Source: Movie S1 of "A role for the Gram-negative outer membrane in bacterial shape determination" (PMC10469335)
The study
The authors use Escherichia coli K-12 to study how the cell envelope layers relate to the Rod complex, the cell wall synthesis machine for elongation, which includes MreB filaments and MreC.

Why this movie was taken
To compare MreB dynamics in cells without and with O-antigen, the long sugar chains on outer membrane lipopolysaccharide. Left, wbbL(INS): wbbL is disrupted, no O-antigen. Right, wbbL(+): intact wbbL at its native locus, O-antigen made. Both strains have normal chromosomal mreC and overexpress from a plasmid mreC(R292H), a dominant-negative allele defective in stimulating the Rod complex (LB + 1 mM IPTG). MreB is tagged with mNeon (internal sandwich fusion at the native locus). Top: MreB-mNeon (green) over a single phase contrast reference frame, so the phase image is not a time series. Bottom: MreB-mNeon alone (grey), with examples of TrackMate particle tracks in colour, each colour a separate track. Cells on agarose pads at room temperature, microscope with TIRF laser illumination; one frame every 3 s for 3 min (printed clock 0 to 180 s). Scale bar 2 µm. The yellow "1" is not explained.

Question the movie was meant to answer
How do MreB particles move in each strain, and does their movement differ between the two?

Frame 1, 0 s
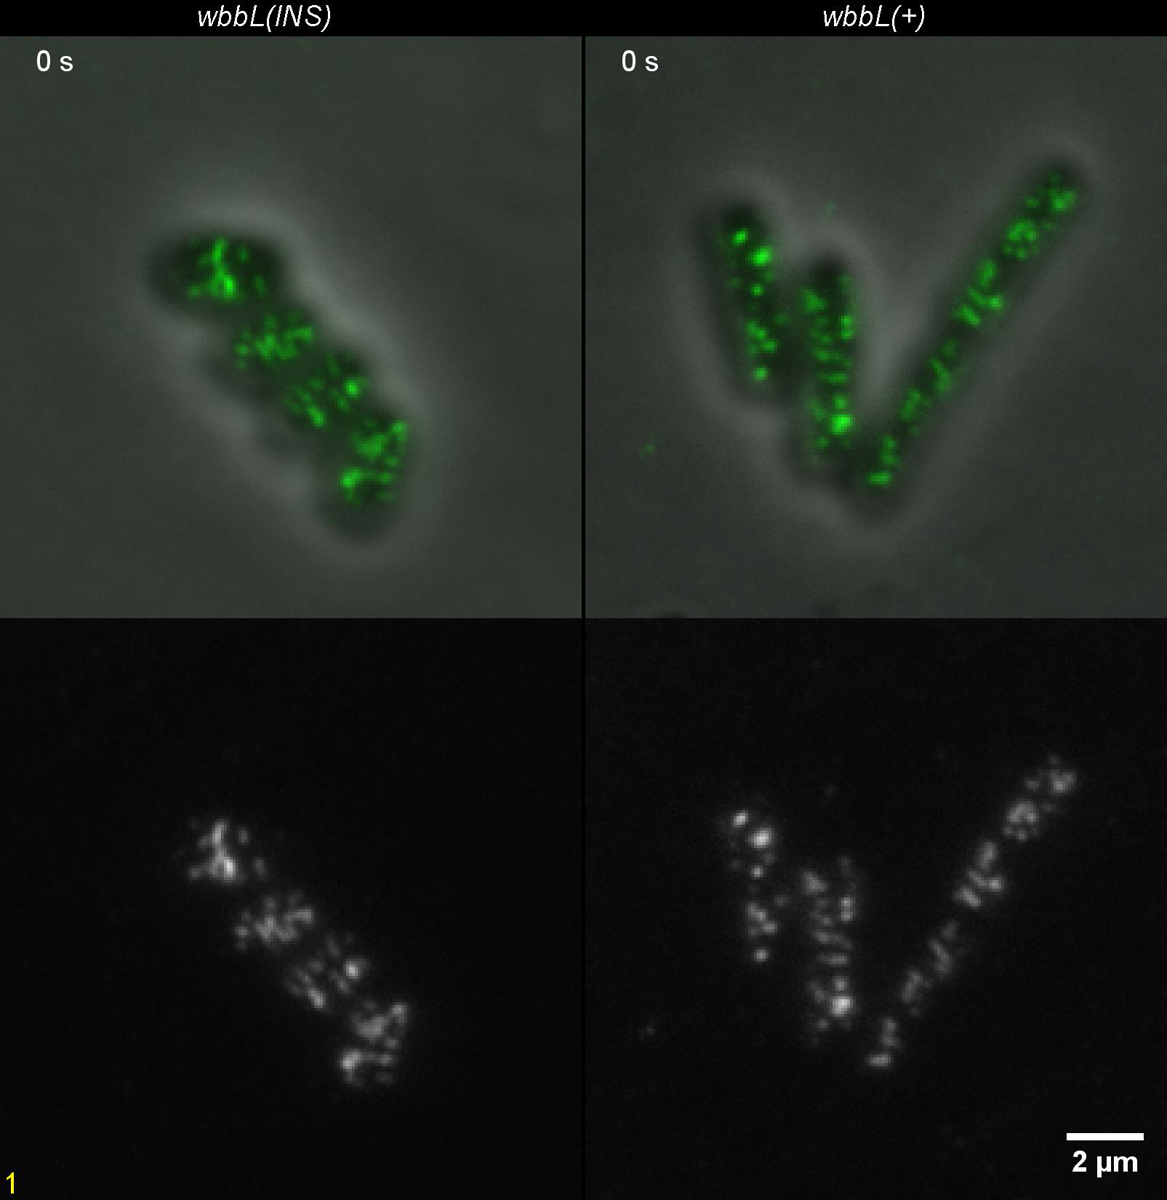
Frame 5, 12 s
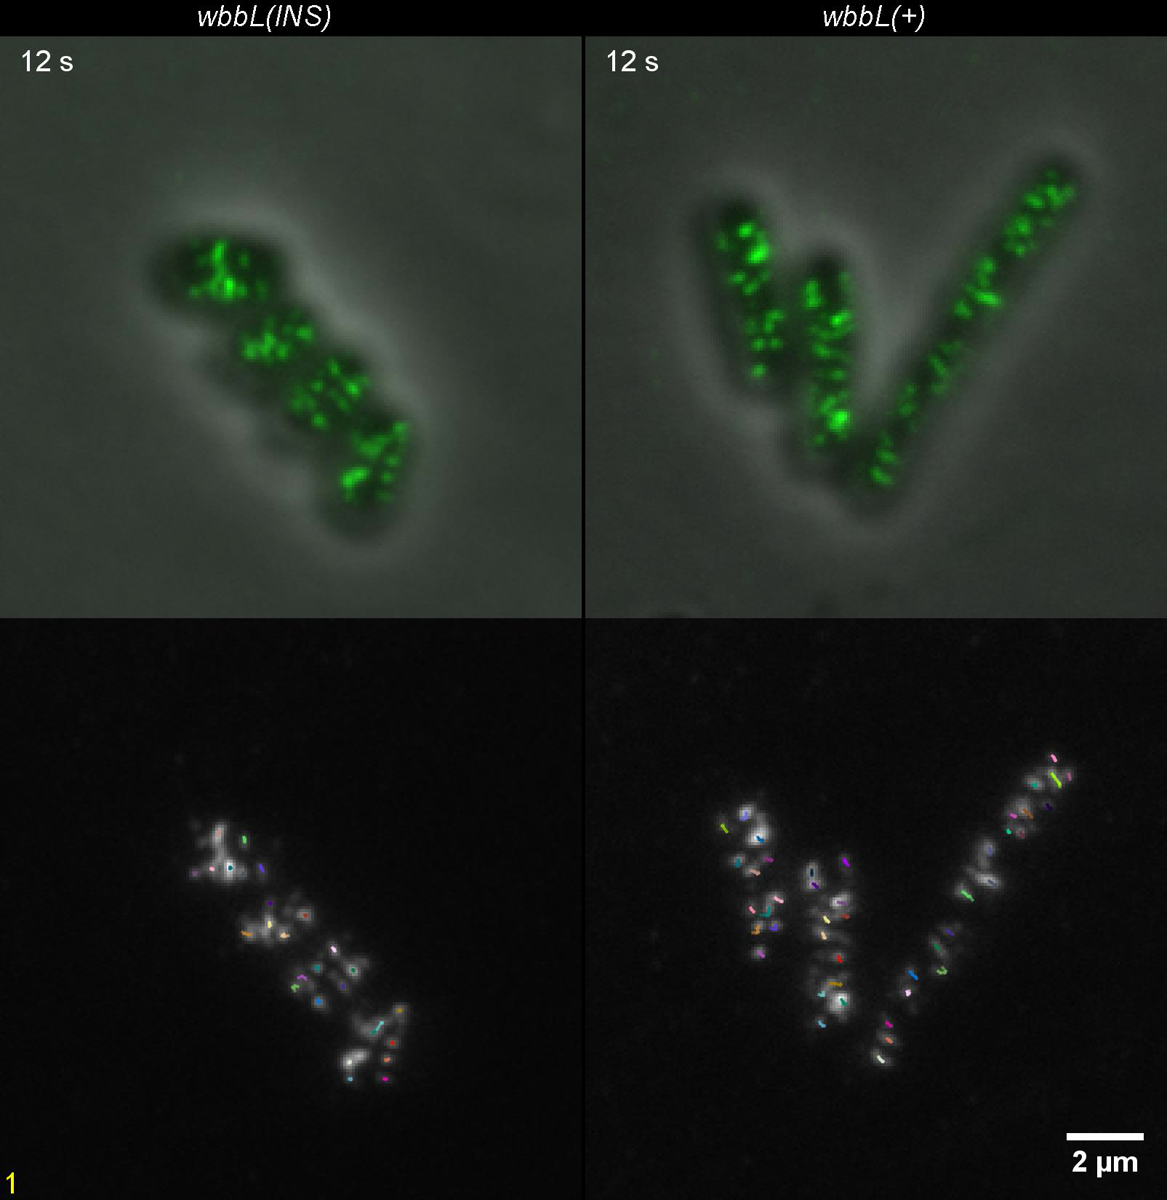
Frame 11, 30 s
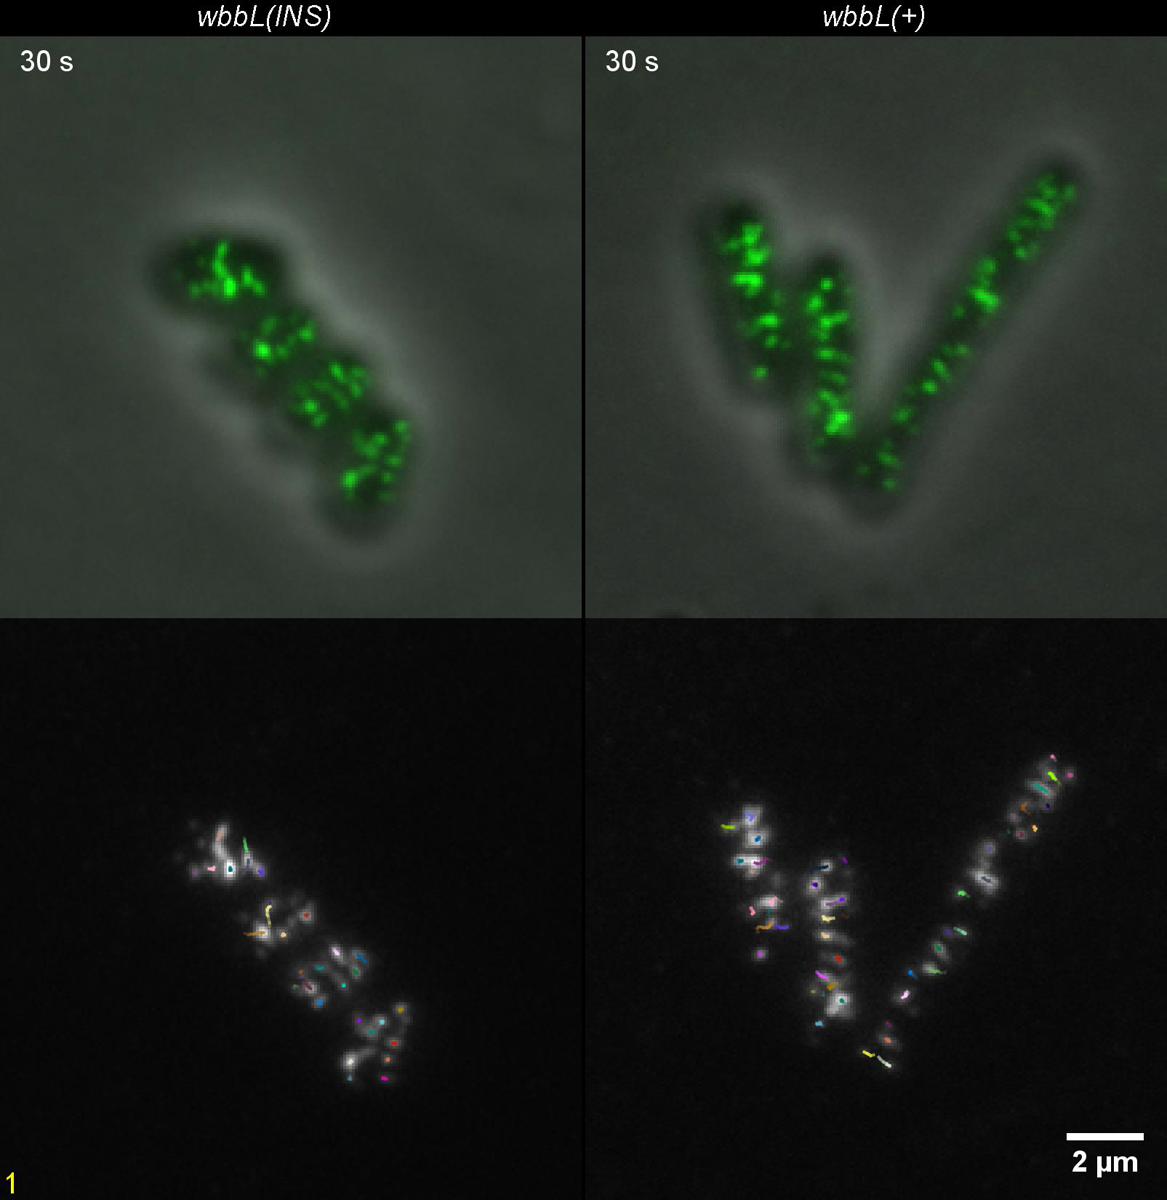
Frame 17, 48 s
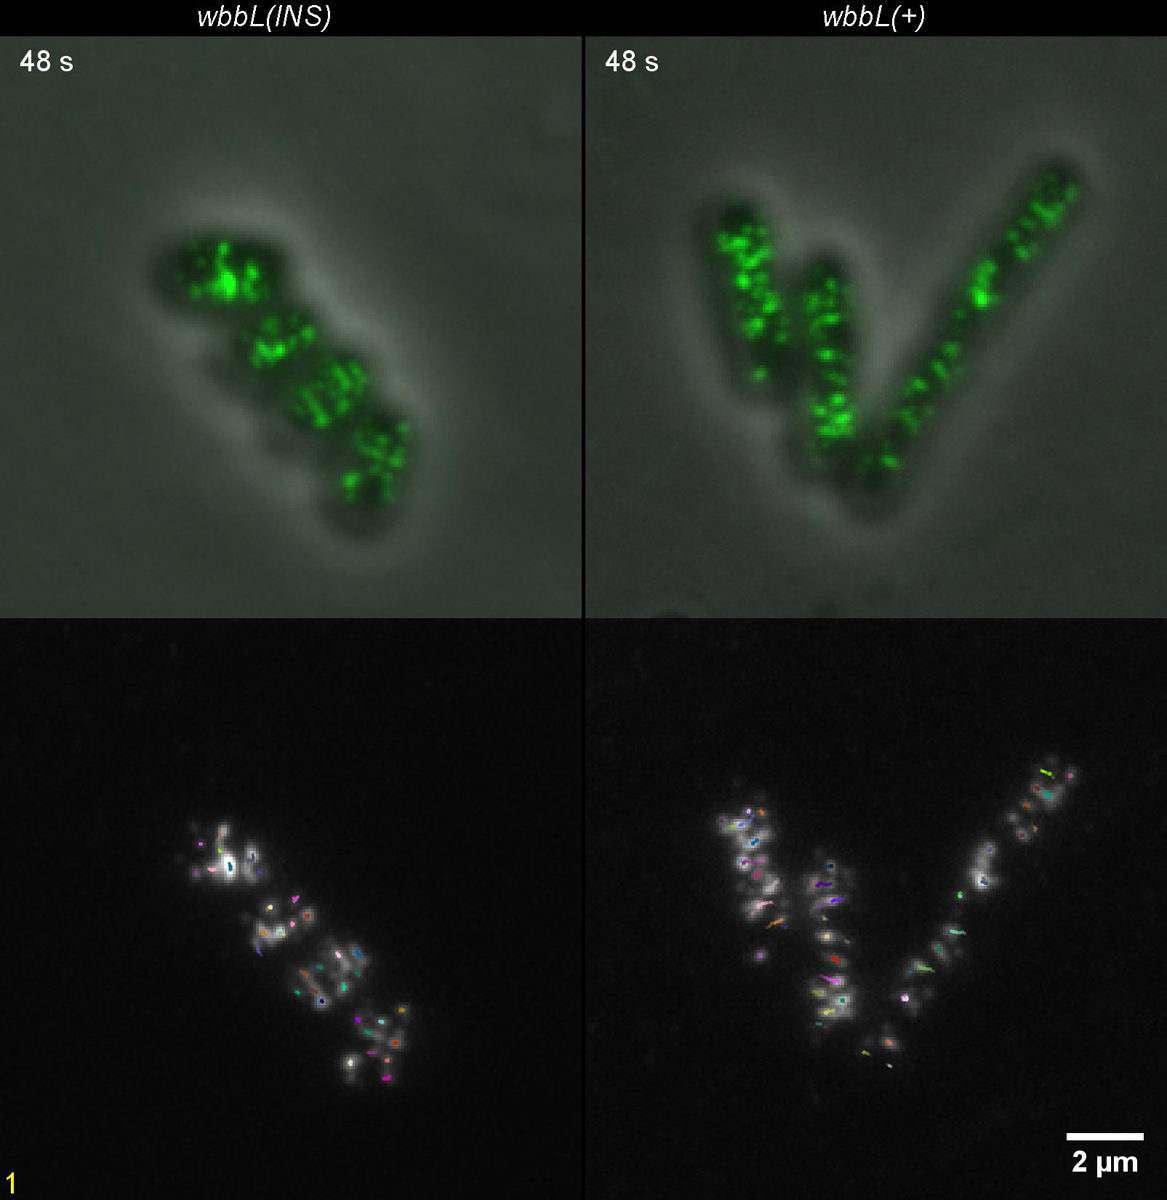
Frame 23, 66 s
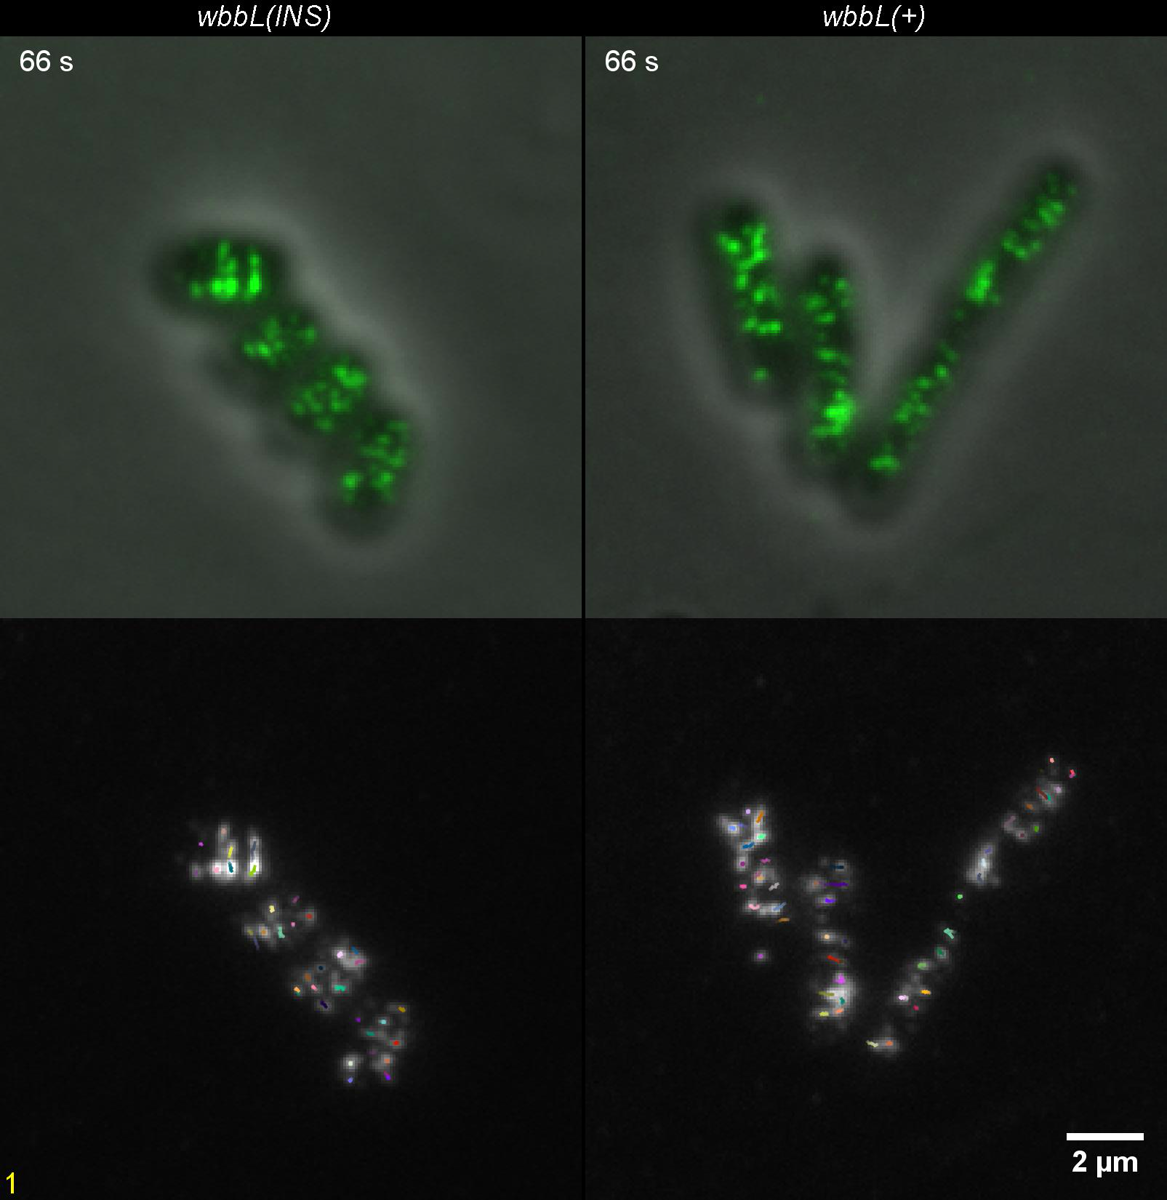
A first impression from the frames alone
A MreB spot sits still for about 100 s, widens into a crosswise bar, splits in two, and the two halves stay as a pair. Seen: this assembly has few neighbours, so its history can be followed better than most. It stays one spot at nearly the same place from 0 s to about 102 s, widens across the short axis at about 108-126 s, becomes two spots by about 138-144 s, and the pair is still side by side at 180 s. The notes mention only the split. Established: MreB forms antiparallel paired filaments, and Rod complexes can travel either way around the cell. Inference: a stalled assembly could hold synthases pulling in opposite directions, then be drawn apart when one side wins or the filament breaks. The halves moving only a short way and stopping would fit brief activity in a partly blocked complex. Arrival of a second filament from outside the TIRF layer is the main alternative.

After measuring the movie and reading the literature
One MreB spot probably drifts across a parked one
In the one event examined, what looks like a parked MreB spot splitting in two is probably a second spot that appears beside it, travels across it at about 10 nm per second and nearly stops on the far side.

One event in one cell was examined, and the paper has no other movie. Two questions could not be tested at all: whether the two spots exchanged roles while overlapped, and whether the second came round the cell from outside the TIRF layer.

The first reader picked an isolated MreB spot near the lower end of the left O-antigen-positive rod. It sits still, widens into a crosswise bar, and ends as two spots. That sequence is real. The reading of it as one assembly splitting is not supported.

If one filament split, the light should be kept and each product should be half as bright. Instead the light rose 2.5-3 fold (14.3 at 57-78 s, 43.2 at 120-135 s, 36.0 at 144-162 s), and each final spot was about as bright as the original. A simulated conserved split changed the fitted flux by at most 10%. The display is linear and unsaturated here, and the rest of the rod dimmed meanwhile.

Where did the light come from? After subtraction of the resting spot, an added particle lies 4-7 px (0.1-0.2 um) to the left at 90-96 s, passes the resting spot at about 100 s, moves right at 9.5 nm/s, and almost stops after 150 s. The still earlier points (84-87 s) are too faint to trust alone: quiet frames give spurious fits of up to 16 units, though at most 5 that far left. A simulation of growth rightward from the spot puts the added light on the spot at 84-96 s, not left of it.

One argument I used before fails. Strips on the left brighten and then dim, but simulated growth does this too, because the parked spot itself shifts by a few pixels. The parked spot is therefore not perfectly fixed, and total light at the peak exceeds that of the later pair. Growth that began leftward was not simulated.

The best account is a moving particle passing a parked one and nearly stopping beyond it (82%); growth in place and breakage is the main rival (14%), fission about 2%. What drives the motion is inferred, not measured.

The source paper plots confined and directed MreB tracks (Fig. 5) and, in the parts read, describes no such event. Figs 4 and 6 do not show it. Crossing MreB patches are already in print: 7% of traces in PMC5467245, and frequent crossing in PMC5854468. Runs ending in a pause are in PMC11208587. The finding is ordinary; only an untested contact effect would be new.

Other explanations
1. Growth in place by added MreB, then breakage (about 14%). For: rise in signal, nearly fixed left spot, moving right edge, strip rise-and-fall reproduced. Against: added light first lies left of the spot at 90-96 s, where rightward growth puts it on the spot. Only rightward growth was simulated; growth first to the left, then right, was not tested.
2. Fission of one stalled assembly by opposing synthases, the first reader's idea (about 2%). It predicts conserved signal and two half-bright products. Found: 2.5-3 fold rise, each product about as bright as the original.
3. Two spots present but unresolved from the start (about 1%). Flux was flat or slightly falling to about 90 s, so the second spot's light was not there.
4. Focus, TIRF angle, drift or display change (about 1%). The upper part of the same rod dims from 572 to 402 between 96 and 132 s; jitter is common to the panel.
5. Knock-on, a sub-case of arrival: the newcomer parks and the old spot moves off. Not separable from pass-through by position or brightness; I guess 15-20% within the arrival reading.

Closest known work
PMC5467245 (passages opened), the nearest: TIRF of MreB patches in B. subtilis and E. coli. Crossover, pause and reversal had been reported before; in its 312 kymograph traces crossings were 7%, pauses <2%, reversals at most one; only a fraction of patches moves. Same: one patch passing another, static and directed patches together. Different: here one of the two is parked, and cells make dominant-negative MreC(R292H). Left as new: nothing beyond one more example in this strain.
PMC5854468 (passages opened): MreB/Mbl paths close in time frequently cross in B. subtilis. Same: crossing; different species, both moving.
PMC11208587 (passages opened): B. subtilis MreB runs end in pause or reversal in about half of cases, median pause 27 s; tug-of-war model. Same: a run that ends in a stop; different: single molecules seen round the whole cell; no splitting in the passages read.
PMC6355991 (passages opened): static and directed populations; no splitting in the passages read.
PMC7089770 (abstract opening only): PBP2 tracking in E. coli.

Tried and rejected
Left-strip rise-and-fall as proof of transit: withdrawn, a growth simulation gives it too. Free two-Gaussian fits before 90 s: second component runs to the bounds or splits the same spot. Cumulative registration: biased by real MreB motion, used only for step jitter. One script failed midway and was redone. Six literature searches found no report of MreB assembly fission of this kind in titles or abstracts.

